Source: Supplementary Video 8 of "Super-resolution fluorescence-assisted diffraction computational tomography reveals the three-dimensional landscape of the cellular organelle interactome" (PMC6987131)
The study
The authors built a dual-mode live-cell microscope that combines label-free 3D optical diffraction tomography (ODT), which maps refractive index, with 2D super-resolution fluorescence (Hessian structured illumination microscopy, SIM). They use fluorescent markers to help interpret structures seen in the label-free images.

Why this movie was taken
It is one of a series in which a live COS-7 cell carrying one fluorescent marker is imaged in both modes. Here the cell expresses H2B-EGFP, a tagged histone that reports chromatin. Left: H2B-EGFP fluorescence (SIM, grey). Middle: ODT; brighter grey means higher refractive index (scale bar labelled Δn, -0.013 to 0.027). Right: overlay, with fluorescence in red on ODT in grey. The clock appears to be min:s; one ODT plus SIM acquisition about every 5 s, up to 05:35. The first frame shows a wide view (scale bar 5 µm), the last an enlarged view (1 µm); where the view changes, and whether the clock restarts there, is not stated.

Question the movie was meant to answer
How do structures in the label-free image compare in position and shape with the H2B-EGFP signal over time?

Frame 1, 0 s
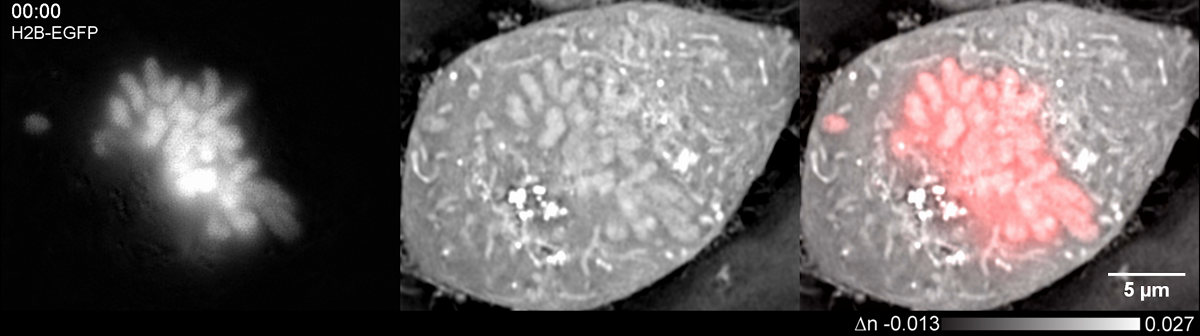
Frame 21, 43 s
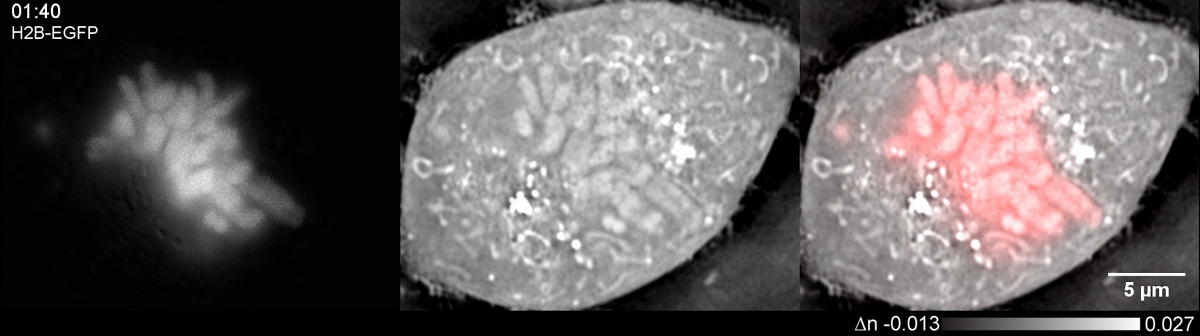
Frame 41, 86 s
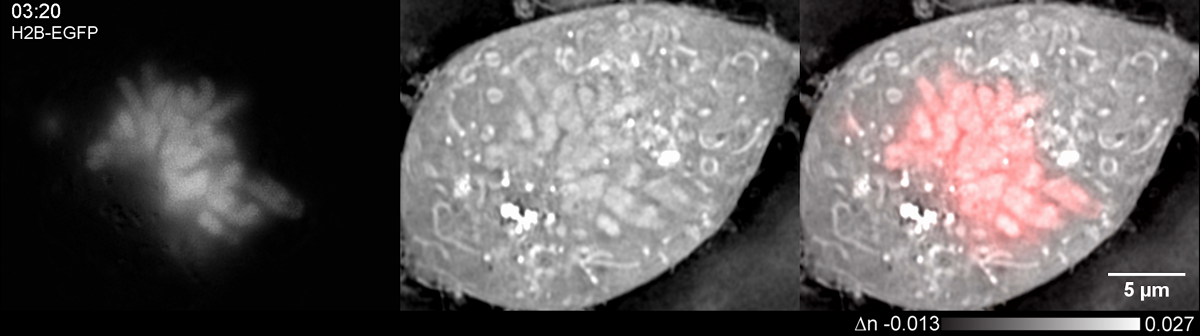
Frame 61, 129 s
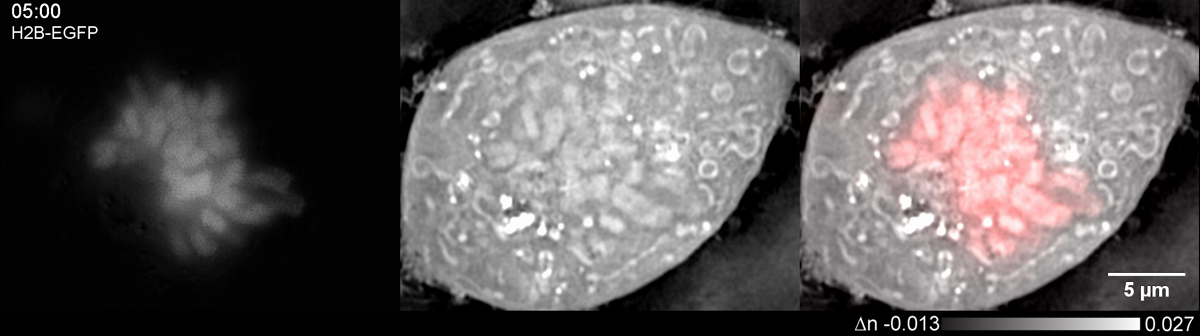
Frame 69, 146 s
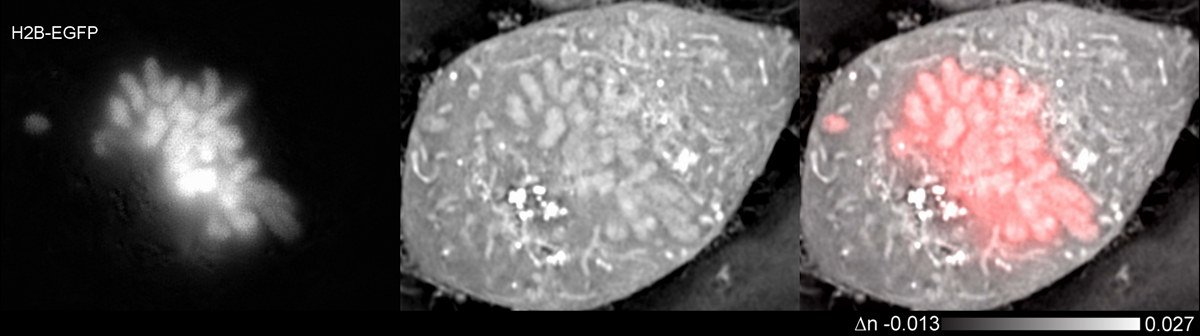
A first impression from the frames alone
Mitochondrion-like threads curl into hooks and rings about a micrometre wide and can open again within about a minute. Seen: one straight thread becomes a hook by about 00:35, closes into a ring near 04:25 and gapes again; hooks and rings are commoner at the end than at 00:00. Known: mitochondria in mitosis usually fragment and detach from microtubules, and light stress can round or curl them. Inference: a thread freed from microtubules may bend under its own curvature or membrane tension without dividing, so the curl could be a reversible intermediate rather than damage. Ring formation without visible scission in a mitotic cell is not explained by the background. Identity is unlabelled here, and some rings may be vesicles.

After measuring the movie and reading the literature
Curling mitochondria in a dividing cell are ordinary
In one dividing cell, one thread that looks like a mitochondrion was seen going from a line to a hook to a near-ring in minutes, probably partly by moving into view, and similar loops occur in one cell imaged without the fluorescence laser and in one cell with labelled mitochondria, so the behaviour looks ordinary.

What cannot be tested comes first. This dividing cell has no mitochondrial marker and no published 3D stack, so whether a thread really closes and reopens cannot be settled. The claim that hooks become commoner also failed a repeat: a fine-scale detector shows a rise from about 0.25 to 0.33, a coarser one shows none (0.176, 0.121, 0.169).

What is seen is narrower. One thread near the pointed end is straight for 15 s, a hook by 30-40 s, a near-complete ring 1.2-1.3 µm across at 260-270 s and gapped from about 290 s. A neighbour touches it at closure. Of five curved objects examined, one began as a line, two closed from a hook, and three first appear already curved. They were picked for visibility.

A thread of fixed length bending in the plane does not fit the main example. Its visible length rises from 1.7-2.0 to 2.7-3.4 µm, its span stays near 1.5 µm and its contrast falls by about a third. In Video 4 a MitoTracker-labelled bar that truly curls in the plane gets visibly shorter in span (by eye). The main thread was probably also sliding or tilting into view. Tilt alone fails, since a rigid edge-on arc gives too short a line in a thin section. Real bending occurs too: a left-edge thread turns from hook to loop while staying in view.

Light damage is not needed but not excluded. Hooks and lassos are plentiful in the one ODT-only dividing cell, and the curled fraction there (0.21-0.29) is no lower than here at the same coarse scale, though thread counts differ greatly. In the one long SIM-imaged H2B-EGFP movie, it does not rise over more than an hour. These are one cell each.

The source paper already says mitotic worm-like tubules 'freely spanned and twisted most of the time' and identifies them as mitochondria; Figs 2 and 4 show twisted, hooked and looped examples. It does not report ring closing and reopening in what I read. The nearest other work, PMC12377718, filmed lasso mitochondria that form within a minute and repeatedly break and reform, in non-mitotic stressed cells as far as stated. What is left is one label-free example in one mitotic cell, with cause and mechanism untested. I score it low.

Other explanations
1. In-plane bending at fixed length (the first reader's idea): about 15% as the whole account of the main thread. For: smooth sequence; a left-edge thread does bend in view. Against: visible length grows, span does not shrink.

2. Light-stress curling from SIM: about 10% as main cause. For: SIM arrested mitosis in 3 of 3 cells the authors report; fine-scale rise here. Against: no rise in the coarse repeat, and curled fraction in ODT-only Video 1 (0.21-0.29) no lower than here (0.12-0.18); no rise in Video 9. One cell each, different scales and thread counts, so a smaller effect is not excluded.

3. Some rings are vesicles: under 5% for the main thread, a line first; perhaps 40% for rings with no line stage, 2 of 5 objects.

4. Rigid tilt alone: about 10%.

5. Apparent rise from a change of plane or cell shape: plausible, not separable without the z stack.

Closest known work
Nearest, opened at passages: PMC12377718. More than 100 mitochondria tracked for 10 min at 5 s intervals; lassos form within a minute and in RHOA-overexpressing hypoxic gastric cells constantly break and reform. Same: minute-scale reversible loops. Differs: matrix marker, hypoxia/RHOA, not stated as mitotic, tips fuse. Left as new: at most one label-free example in one mitotic cell.

PMC6987131 (source, opened): same threads described as twisting in mitosis; no ring counts.

PMC10008531 (opened at passages): rod, smile, snake and ringed mitochondria; actin and vimentin increase bending. Xenopus melanocytes, not mitosis.

PMC5762872 (opened at passages): uncoupled tubules turn globular without fission within 10 min; most apparent rings had no through hole. Shortening, not hooking.

PMC11076292 (opened at passages): microtubule contacts lost in metaphase and actin comet tails push mitochondria. A possible cause of motion; curling not found in passages read.

PMC7990722: attempted, not in the open collection. PMC6922317: search opening only.

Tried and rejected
Late increase in hooks: found at fine scale, not at coarse scale, so downgraded. The fine detector misses visible rings and flags chromosome gaps; the coarse one finds few threads in this movie. Comparison with Video 1 has unequal pixel size and thread count (78-95 threads per frame against about 6). Video 4 control traced with broken skeletons, used by eye only. Tracker merged the thread with neighbours in many frames (16-17, 19, 26-27, 32-39, 41-42, 45, 50, 52 onward); intensity used hand-picked clean frames only. Rigid tilt model fits only in part. Bleaching: H2B signal halves, ODT background steady. Searches on curling and buckling gave no closer mitotic example.

